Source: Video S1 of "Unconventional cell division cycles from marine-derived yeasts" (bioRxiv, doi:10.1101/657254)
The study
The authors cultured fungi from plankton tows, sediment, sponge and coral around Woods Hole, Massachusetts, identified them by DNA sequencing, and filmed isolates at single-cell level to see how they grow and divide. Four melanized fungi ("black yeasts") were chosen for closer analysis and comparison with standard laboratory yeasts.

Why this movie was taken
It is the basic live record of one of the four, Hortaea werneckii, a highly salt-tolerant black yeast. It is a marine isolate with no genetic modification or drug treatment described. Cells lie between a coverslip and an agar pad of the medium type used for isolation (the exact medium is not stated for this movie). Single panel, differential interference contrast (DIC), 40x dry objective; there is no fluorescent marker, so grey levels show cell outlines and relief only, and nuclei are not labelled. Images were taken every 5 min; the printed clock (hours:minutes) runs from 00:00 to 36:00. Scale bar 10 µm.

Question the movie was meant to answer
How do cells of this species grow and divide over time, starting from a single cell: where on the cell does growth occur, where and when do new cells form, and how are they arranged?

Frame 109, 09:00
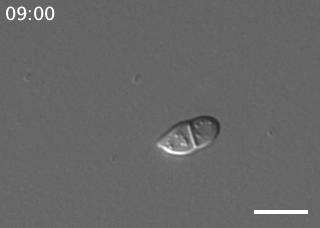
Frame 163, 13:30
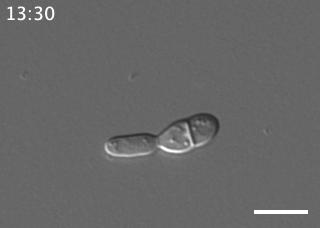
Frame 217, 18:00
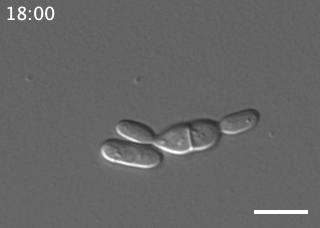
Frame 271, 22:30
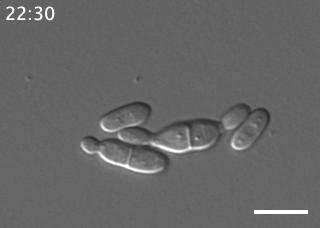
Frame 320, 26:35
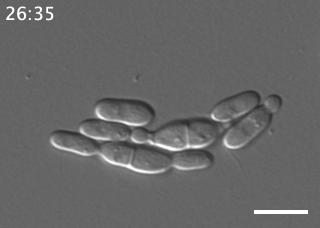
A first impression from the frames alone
One cell combines two division modes in order: medial fission without separation, then polar budding from each half. Seen: the founder builds a straight mid-cell septum (trace 05:25, clear 06:00), the halves stay joined, and buds then arise only at the two poles away from the septum (points from about 09:00 and 15:00). The first daughter (septum about 20:15, bud 21:45), the second released daughter (septum 27:55, bud 29:40) and one granddaughter rod (septum 32:50, knob 36:00) repeat it. Established: standard laboratory yeasts use mainly either fission or budding. Inference: the cytokinesis plane switches from a mid-cell ring to a polar neck within one lineage, so the cell must reposition its division machinery between successive cycles.

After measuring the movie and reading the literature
Salt yeast splits internally, then buds at ends
A salt-loving black yeast often builds a wall across its middle without separating and then buds from its outer ends (4 cells in this movie), as the paper itself reports, but three of the eight daughters that could be scored appeared to bud with no visible wall first.

What could not be tested comes first. There is no wall, nuclear, septin, myosin or polarity marker, and no second movie of this species. Movement of the division machinery from mid-cell to neck is therefore inference only. The row-wise test for a septum also has two overlapping readings.

The observation itself is sound. The founder lays a straight wall across its middle at about 05:25-06:00. The halves stay joined. The left half draws out its pole and buds from about 08:55; the right half buds at about 14:55. The first daughter septates at 20:15 and buds at 21:25 and about 24:30. The second left daughter septates at 27:55 and buds from 29:20. A granddaughter septates at 32:35 and shows a knob at 35:35. So 4 of 4 cells followed long enough after septation budded at their poles; two others septated too late to tell. Ridge scores rise from 1.2 to 21.6 in the founder when the wall forms, and are 7-42 in other septated cells except one crowded reading of 3.1.

It is a common order rather than a fixed one. Of nine scorable cells, six septate first: the founder and five of eight daughters. Three daughters bud first without a visible wall, at 25:55, 29:15 and 31:15. DIC shear runs at about 44 degrees, so a wall would be easy to see in the first of these, which buds twice, fairly visible in the second, and nearly hidden in the third when it buds. The first is firm, the second probable, the third weak. The founder septates once and then makes at least seven buds, so strict alternation does not describe it either.

After the wall forms, each half is a compartment, with one nucleus in the paper's fixed cells. A polar bud is then that compartment's next division. "One cell" switching its cytokinesis plane overstates what is seen.

The finding is the source paper's main result for this species. The section "Alternation between fission and budding" cites this movie, and Figure 3A shows its stills. Figure 3C counts septation first in 139 of 139 cells and budding next in 128 of 139; as I read its drawings, released or attached daughters then bud (28/52) or septate (24/52). That covers the exceptions here. A later study repeats fission followed by polar budding in another strain with salt.

In sampled frames of three movies of other species no such sequence was seen. Nothing new remains except what decides whether a newborn rod septates or buds, which this movie cannot answer.

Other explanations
1. Mid-cell line is an optical effect or partial wall. Missing test: wall or membrane stain. Against: lasts for hours at several orientations, and fixed cells show one nucleus per compartment. 3%.
2. Obligatory septum before budding in every cell. For: G1's septum would be hard to see (4 degrees from shear axis at budding), and ridge scores overlap in two readings. Against: D2, well oriented, buds twice with no visible septum; D5 probably agrees. 5%.
3. Strict alternation of modes. Against: founder septates once and then buds at least 7 times; D2 buds twice. 2% as a strict rule (the paper writes "generally" and also "systematically").
4. Crowding selects bud-first. Density dependence is cited in print, but D3, D4 and G3 septate in the same crowd; not tested. 15% as a contributor.

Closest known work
Nearest: the source preprint 10.1101/657254 (opened): same movie, order, pole location and non-separation, with larger counts. Nothing in the finding is left as new.
Published version PMC7076734: tried, not openly available.
PMC10512279 (opened): strain EXF-2000 with salt does fission first, then polar budding. Its introduction says daughters "follow this same pattern"; 3 of 8 here appear not to. Differs in strain and salt tests.
PMC11705896 (opened): restates septation, then polar budding; adds genetic tools.
PMC10190654 (opened): states that several Dothideomycetes alternate modes and cites Goshima 2022 for density dependence; Goshima 2022 itself was not opened.

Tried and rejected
Duplicate-frame check: none. First ridge measure (peak-to-peak) overlapped between septated and unseptated cells (D2 23.0 at frame 308 and founder 21.5 before septation, against D1 16.5). A row-consistent version separates most but not all readings, so absence of a septum rests mainly on frame-by-frame viewing. Thought that the bud-first daughters contradict 139/139; rejected because the schematics place daughters in the later branches. Search for septin or myosin imaging in this species found none.

